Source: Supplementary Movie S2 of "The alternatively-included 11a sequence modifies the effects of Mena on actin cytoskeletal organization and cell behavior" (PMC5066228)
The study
The authors examine how including the 21-amino-acid 11a sequence in Mena bears on actin organization, membrane protrusion and cell movement, using cultured cells that express or are depleted of particular Mena forms. Mass spectrometry found a phosphorylated serine (serine 3) within the 11a sequence.

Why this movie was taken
It is part of the test of that serine. MTLn3 mammary carcinoma cells stably express GFP-Mena11a (left panel, labelled MENA 11a) or GFP-Mena11a S>A, in which the serine is replaced by alanine and cannot be phosphorylated (right panel). Imaging is differential interference contrast, so grey relief shows cell shape and surface; the GFP is not shown. Cells were serum-starved in the protrusion assay. 5 nM EGF is added at 60 s (clock 01:00) and stays for 300 s. One frame every 3 s for 360 s; clock in min:s at lower right. No scale bar is given.

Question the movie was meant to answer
How do the cell edges behave before and after EGF in each cell, and does the serine-to-alanine change make any difference?

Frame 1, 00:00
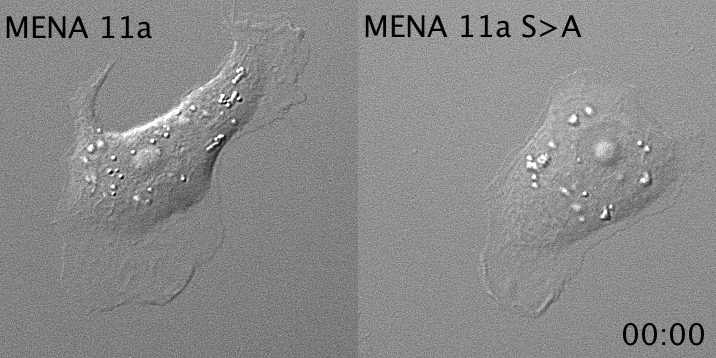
These are two mammary carcinoma cells waiting for a growth-factor cue, and the process under test is how actin pushes their edges outward. In MTLn3 cells, other work shows that EGF receptor signalling activates cofilin and the Arp2/3 complex, creating free actin barbed ends beneath the membrane. Filaments growing from those ends drive a broad, thin lamellipodium within minutes. Mena binds near barbed ends, helps them elongate and opposes their capping, whereas the 11a isoform is generally linked to weaker EGF-driven protrusion. If phosphorylation of the 11a serine provides that restraint, the S>A cell should respond differently to EGF.

Neither cell is rounded or edgeless despite starvation. The Mena11a cell has a thick body, with a smooth, concave side that is probably under contractile tension between adhesions, and it spreads thin lamellae at both ends. The S>A cell is flatter, with a nucleus and prominent nucleolus, a thin fringe around much of its body and one lobe whose rim is slightly raised, perhaps a small ruffle. Refractile granules, probably vesicles or lipid droplets, dot both cells. One frame cannot show whether these edges are advancing, resting or retracting, so the minute before EGF must supply each cell's own baseline.

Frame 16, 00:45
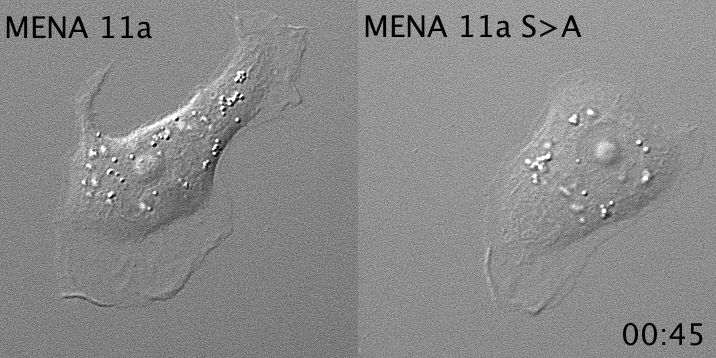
Both cells are still without EGF, yet their edges are not quiet, so starvation has left basal actin turnover and, in the Mena11a cell, slow directed remodelling. Its lamella edges outward along both flanks, while the concave side of the body and the outer flank of the narrow end draw in by similar small amounts. Protrusion on one side and withdrawal on the other suggest a cell that is already polarised and creeping toward its broad lamella, probably with actomyosin pulling in the rear. The far margin shows little net gain, and by 00:45 the stretch at its corner has folded back into a raised rim. This is probably a small ruffle, where actin pushes against a poorly anchored edge and lifts it rather than spreading it. Focus changes in this panel limit how finely the edge can be followed.

The S>A cell nearly holds its outline. The flanks of its lobe edge out slightly in the first half-minute and then stop, one side of the lobe keeps a raised rim from about 00:15, and a small process on the opposite side of the body becomes more distinct. Neither cell has a zero baseline, so an EGF response must exceed this local remodelling.

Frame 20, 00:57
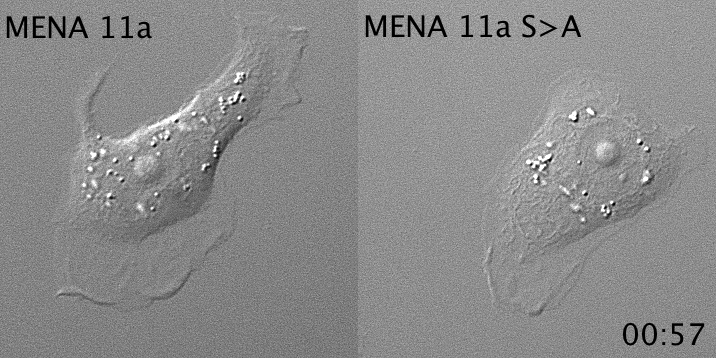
Both cells reach the end of the EGF-free period without net spreading, but only the S>A cell is close to still. The Mena11a cell keeps its area about constant because opposing movements balance: the outer flank of its lamella creeps outward while the concave side and the narrow end's flank withdraw, and its nucleus has begun to shift toward the lamella. This baseline is slow translocation, probably with rear contraction, so later edge gains or rear retraction cannot be credited to EGF unless they change pace or place. The raised rim on the broad lamella persists, its corner creeps slightly outward, and the rim along the other flank becomes more pronounced from about 00:51. Actin there is probably assembling while the poorly anchored membrane lifts or folds. Focus shifts, strongest at 00:51, could exaggerate the relief, but the rim stays visible across them.

The S>A cell keeps its lobe, fringe and small side process in place, and its raised rim neither travels nor spreads. Its sharper surface texture is probably focus. Before EGF, then, the Mena11a cell is the more motile of the two. With one cell each, that cannot be assigned to the serine, and each response should be judged against its own baseline.

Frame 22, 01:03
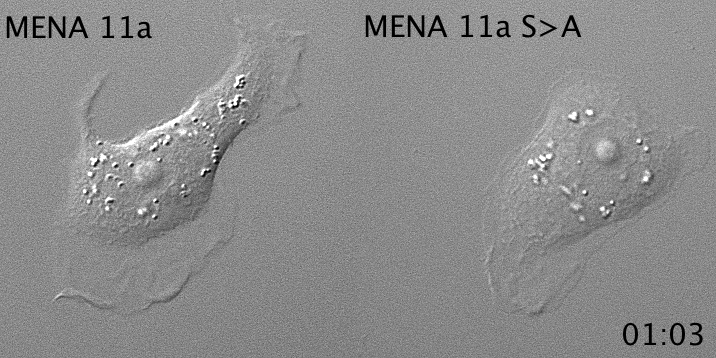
EGF has only just reached these cells, and neither shows a clear protrusive response in its first 3 s. Receptors are probably starting to bind ligand and autophosphorylate, but the steps to cofilin, barbed ends and membrane displacement take longer. In MTLn3 cells, other work puts the early barbed-end peak at around a minute, so this lag is expected in both cells and says nothing yet about the serine.

The Mena11a cell keeps its broad lamella, its raised rim and its tense concave side. Its granules and nucleus shift together by a small amount while their relief changes, which fits a stage or focus disturbance around the addition rather than contraction or transport.

In the S>A cell, a faint thin veil becomes traceable beside the small side process. It could be early spreading, but it appears as the cell's surface texture softens, so a focal plane closer to the substrate may simply be revealing existing lamella. Continued advance there would distinguish the two.

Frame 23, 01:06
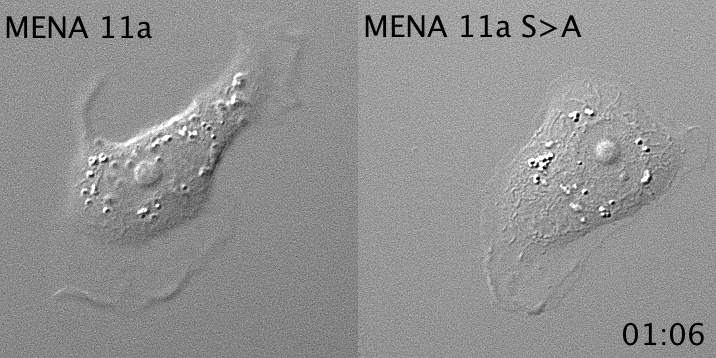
Six seconds after EGF addition, neither cell has begun to protrude, so any signalling under way has not yet become actin-driven edge displacement. The S>A cell keeps its lobe, raised rim and fringe in place. The faint veil beside its small side process gains no ground, which favours existing lamella brought into view by focus over early spreading.

Fine, winding threads now stand out through the S>A cell's body, excluded from most of the thin lobe. They are probably mitochondria, or else folds of the upper membrane. Their appearance within 3 s, together with sharper granules, reflects a focal shift rather than an EGF-induced structure.

The Mena11a cell also retains its outline and concave, probably tension-bearing side. Its lamellar margins soften as the focus changes, but the main rim stays where it was, so this is not evidence of retraction or of ruffle loss. The serine comparison remains open.

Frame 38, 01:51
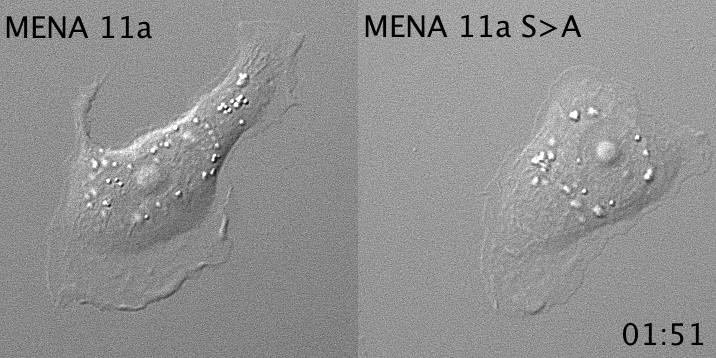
EGF signalling now appears to be reaching the actin machinery, and the two cells answer differently. The S>A cell begins to spread within about 20 s of EGF. Its small side process lengthens from about 01:15 and broadens into a rounded veil by 01:36, and the inner flank of its lobe starts a steady advance at about 01:20. By 01:51 the thin edge beyond the nucleus has also begun to move out a little, while the tip and outer flank of the lobe still hold. New barbed ends are probably elongating at several sites, with Mena11a S>A perhaps supporting their growth. Focus affects how clearly these veils show, but their changed contours fit real protrusion.

The Mena11a cell shows less new extension. The outer flank of its lamella keeps creeping outward at about its pre-EGF pace, and its concave side and narrow-end flank keep withdrawing, so these continue the baseline. What is new is a short, steep ridge at the flank corner from about 01:30 and a more sinuous margin. Actin is probably assembling there too, but lifting membrane rather than extending it. The contrast fits serine phosphorylation restraining protrusion, though one cell each cannot establish that.

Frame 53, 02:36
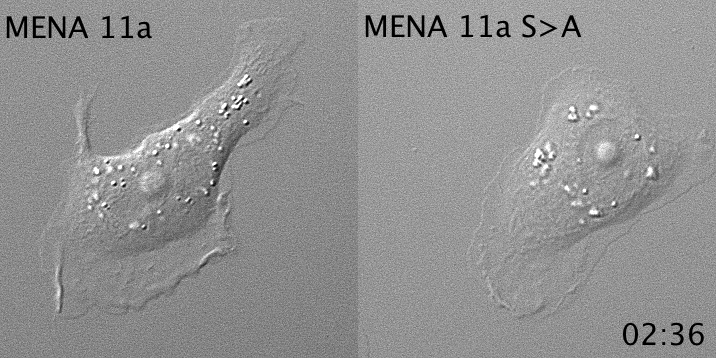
Both cells are now in an active actin response, 96 s after EGF, but they use it differently. The S>A cell keeps turning it into spreading. Its lobe now widens on both sides: the inner flank continues its earlier advance, and the outer flank starts moving at about 02:03 and then travels at a constant pace. The side process broadens and reaches the edge of the view by about 02:25, so its further gain is hidden. The lobe's raised rim gives way to a smoother, rounded edge, with only a brief ridge along the outer flank. New actin there is probably pushing membrane that adheres soon enough to hold the gain, whereas the veil near the nucleus has paused.

The Mena11a cell mainly ruffles. The ridge at its flank corner lengthens by 02:00 and later curls, while a second rises at the opposite corner from about 02:03, lengthens and drifts inward. A thin veil begins to extend beyond that second ridge at about 02:20, so protrusion is starting there rather than absent. The concave side and narrow-end flank still draw in, so the cell gains little area. Mena11a thus has not blocked actin assembly; phosphorylation of the serine may instead limit productive extension, although adhesion or cell-to-cell variation could also explain this difference.

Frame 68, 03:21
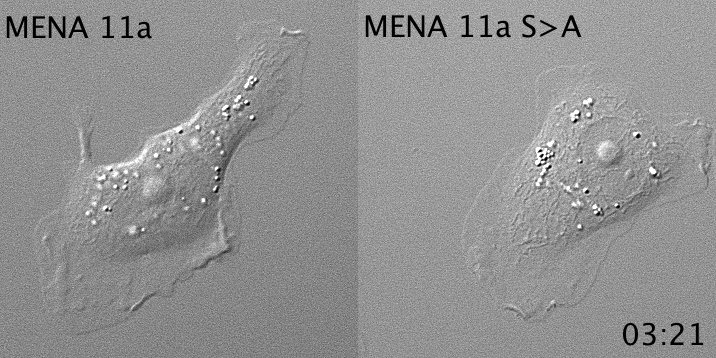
The two cells' responses are converging: the Mena11a cell now turns more of its actin assembly into spreading. The ridge at its far basal corner flattens by 02:51, and the thin veil beyond it extends quickly, faster than the S>A lobe's outer flank. Another smooth veil advances from the flank of the narrow end by 03:06, reversing that flank's earlier withdrawal. New filaments are probably gaining adhesive support at these sites. Elsewhere support seems to fail: the flank-corner ridge persists, the middle of the basal margin folds and draws back toward the body, the narrow tip folds, and the concave side goes on retracting. Local gains are therefore largely paid for by losses elsewhere.

The S>A cell keeps advancing along both flanks of its lobe, and the veil near the nucleus resumes a small gain, but it now ruffles too. Its side process raises a steep rim from about 03:00, and the lobe tip folds by 03:21, probably where pushing outruns adhesion.

The earlier division into a ruffling and a spreading cell was therefore too sharp; Mena11a protrusion looks delayed and local rather than blocked. Serine phosphorylation could produce that delay, but so could variation between cells.

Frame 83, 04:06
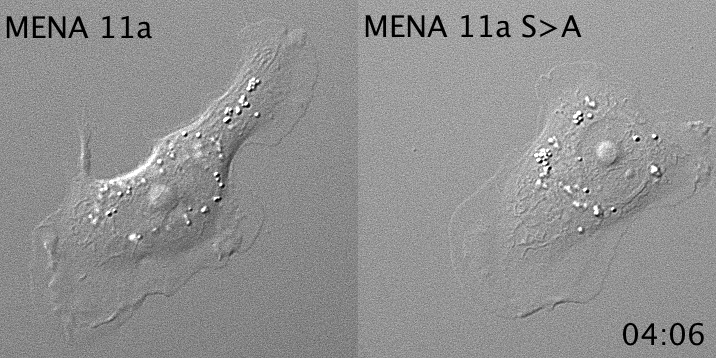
Three minutes into EGF, the Mena11a cell strengthens its delayed shift from ruffling to spreading. Its flank-corner ridge softens and breaks into small folds while a smooth, rounded veil expands beyond it, steadily from about 03:36 and faster than the S>A lobe's flank. Thin veils also advance along the narrow end's flank and past the folded margin at the opposite corner. New actin is probably extending beneath or ahead of older ruffles and adhering. The middle of the basal margin, however, keeps drawing back and folding, so the front is splitting into advancing corners and a retreating centre.

On the concave side the slow retraction of the earlier minutes roughly doubles in pace, and the margin becomes a smoother arc, lengthening the base of the thin process left standing there, probably a retraction fibre. Actomyosin tension may therefore be pulling this side in more strongly as the corners spread.

The S>A cell keeps advancing along both flanks of its lobe. Its tip folds merge into one low rim, and its side process breaks into lumpy ruffles without clear gain. With both cells now protruding, any effect of the serine looks more like timing, place or extent than capacity, and cell variation remains possible.

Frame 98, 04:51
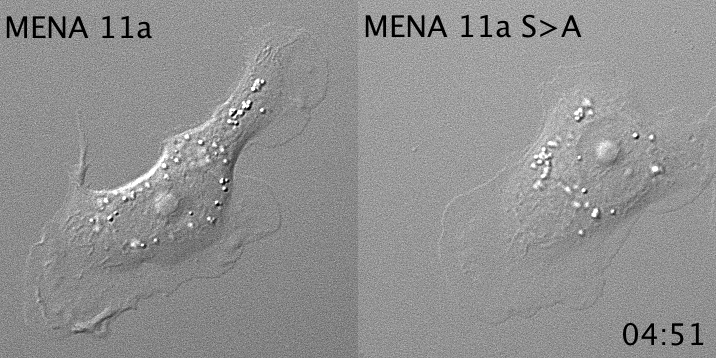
Nearly four minutes into EGF, both cells are still protruding, so actin assembly and adhesion are outlasting the early burst. The Mena11a cell's flank-corner veil advances steadily into a broad, rounded sheet, leaving the older folds behind. Its narrow-end veil and the outer side of its far basal corner gain less. On the basal side of that corner a low fold becomes a steep, thick ruffle by about 04:40 and drifts inward, and the veil ahead of it is being lost, probably because adhesion there is poor. The concave side keeps drawing inward and the retraction fibre thins, consistent with continued actomyosin tension.

The S>A cell's lobe keeps advancing along its outer flank at an unchanged pace. Its tip rim flattens and moves slightly forward, while the inner flank stops advancing at about 04:20 and becomes scalloped. Its side process, already at the edge of the view, loses its lumpy ruffles and its lower margin smooths and gains a little, but from about 04:33 a separate edge enters beside it, probably a neighbouring cell, which makes its outline there uncertain. The veil near the nucleus has stalled.

The Mena11a cell's flank now advances at least as fast as the S>A lobe, so sustained restraint by the serine is not evident in this pair.

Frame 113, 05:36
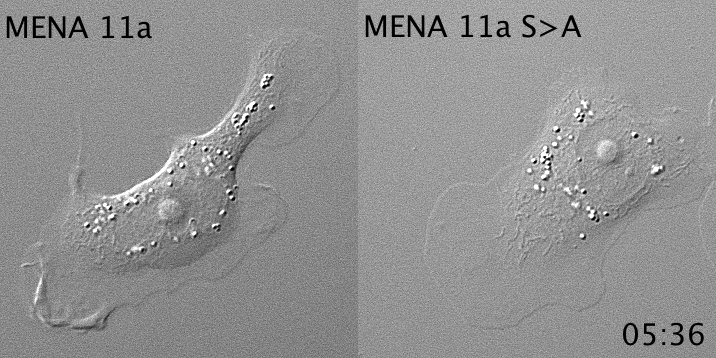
Lamellipodial extension and ruffling are now separating within the Mena11a cell, more than four minutes into EGF. The distal part of its narrow-end veil keeps advancing along the outer flank, while the part nearer the body almost stops. Its flank-corner sheet slows sharply, raising a low rim by 05:36. At the far basal corner the thin veil gives way to a tall, steep ridge from about 05:06, which joins the basal ruffle around the corner. Actin there is probably lifting or folding back membrane whose adhesions failed, so the earlier gain was not held. The concave side now retracts less beside the thinning retraction fibre and more toward the narrow end.

The S>A cell's lobe still advances along its outer flank at the same pace, with a smooth, low margin and little gain at the tip, suggesting adhesion keeps up with assembly. Its response is not uniform either: the veil near the nucleus draws back, leaving short spikes that are probably small retraction fibres. Its sharper threads reflect focus. Curved edges crossing its side process probably belong to a neighbour, so that process can no longer be read.

Both cells still protrude; the S>A margin is less ruffled, but one pair cannot assign that to the serine.

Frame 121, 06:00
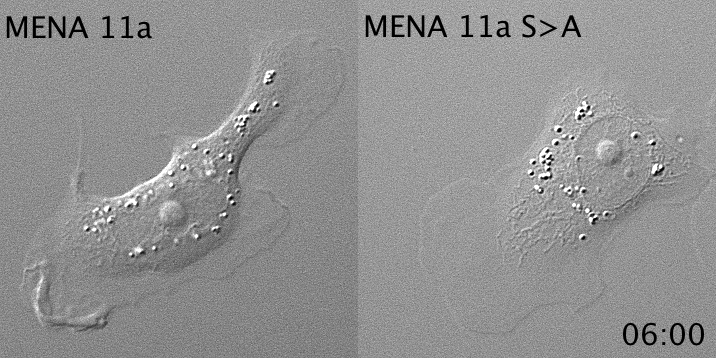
Five minutes after EGF the two responses differ in persistence: the Mena11a cell's advance is tapering, while the S>A lobe is not slowing. In the Mena11a cell, the narrow-end veil and flank-corner sheet edge out only slightly. At the basal corner the outer margin draws back toward the tall ridge, which leans a little inward as its small spike curls into a loop, consistent with actin still folding poorly anchored membrane. The concave side moves little beside the retraction fibre and a little more toward the narrow end.

The S>A cell's lobe keeps advancing along its outer flank at the pace it has held since about two minutes, with a low, unruffled margin, and its tip gains a little. Its sharper nuclear outline and threads reflect focus. The curved edge beside its side process moves closer, as a neighbouring cell's would.

Overall, the S>A cell spread sooner, ruffled less by the end and gained clearly more area. The Mena11a cell ruffled first and then protruded strongly at its corners, but retracted elsewhere. This fits phosphorylation of the serine delaying or limiting productive protrusion, but one pair, with different starting shapes and only one already creeping before EGF, cannot show it; measurements across many cells would be needed.

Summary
EGF receptor signalling creates free actin barbed ends beneath the membrane, with an early peak near one minute in MTLn3 invadopodial precursors (PMC3038862). Filaments growing there advance the edge if the new membrane adheres, and probably lift it into ruffles if it does not. Before EGF (00:00–00:57) neither starved cell spread, but the Mena11a cell was already creeping: its lamella flanks edged outward while its concave side and narrow end withdrew. The S>A cell was nearly still. At 01:03–01:06 neither had responded.

The S>A side process began to extend at about 01:15, its lobe's inner flank at about 01:20 and its outer flank at about 02:03. The Mena11a cell raised ridges from about 01:30, then extended a veil at its basal corner from about 02:20, at the narrow end by 03:06 and at its flank corner from 03:36 to 04:51. Meanwhile its basal margin and concave side retracted. The S>A cell ruffled around 03:00–04:06, its inner flank stopped at about 04:20 and its veil near the nucleus later drew back, but the lobe's outer flank advanced at a constant pace to 06:00. By then Mena11a advance had slowed and its basal corner had folded into a tall ruffle.

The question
The movie answers this partly. Before EGF neither cell gains area, though the Mena11a cell moves; afterwards both protrude. The S>A cell spreads earlier (01:51, 02:36), gains roughly a quarter in outlined area by 04:51 and ends with a low, smooth, still advancing lobe. The Mena11a cell ruffles first, protrudes later and locally (03:21–04:51), gains under a tenth in area and keeps a large ruffle (06:00). At its fastest, however, its edge outruns the S>A lobe, so local protrusion speed is not lower. In the companion movie a Mena11a cell also ruffles heavily, while the GFP and Mena cells spread with smoother edges, so the S>A cell looks more like those. This fits phosphorylation restraining productive protrusion but does not show it: there is one cell of each genotype here, with different starting shapes and motility, unseen GFP levels and focus shifts.

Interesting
The Mena11a cell's nucleus moves about two nucleolar widths toward its broad lamella over the movie, with its concave side, while the S>A nucleus stays nearly still. The movement starts before EGF and is much larger than the small stage shift shown by static debris, so it is real. Rear contraction may drive it, roughly doubling in pace after 03:21; that cause is a guess, which myosin inhibition would test.

Both cells protrude unevenly, although bath EGF should reach all sides: the S>A lobe's inner flank starts first and stops while its outer flank persists, and the Mena11a corners advance while the margin between them retreats. Local adhesion may decide which. The unevenness is clear, the explanation a guess; paxillin imaging with DIC could test it.

The S>A lobe's thin sheet excludes granules and threads. The threads' front stays near its original place, or moves slightly outward, while the lobe grows beyond it, which argues against their being swept back by rearward flow. The new sheet may simply be too thin or too actin-dense to admit organelles. Focus changes thread visibility, so confidence is moderate; mitochondrial and actin labels in confocal stacks would test it.

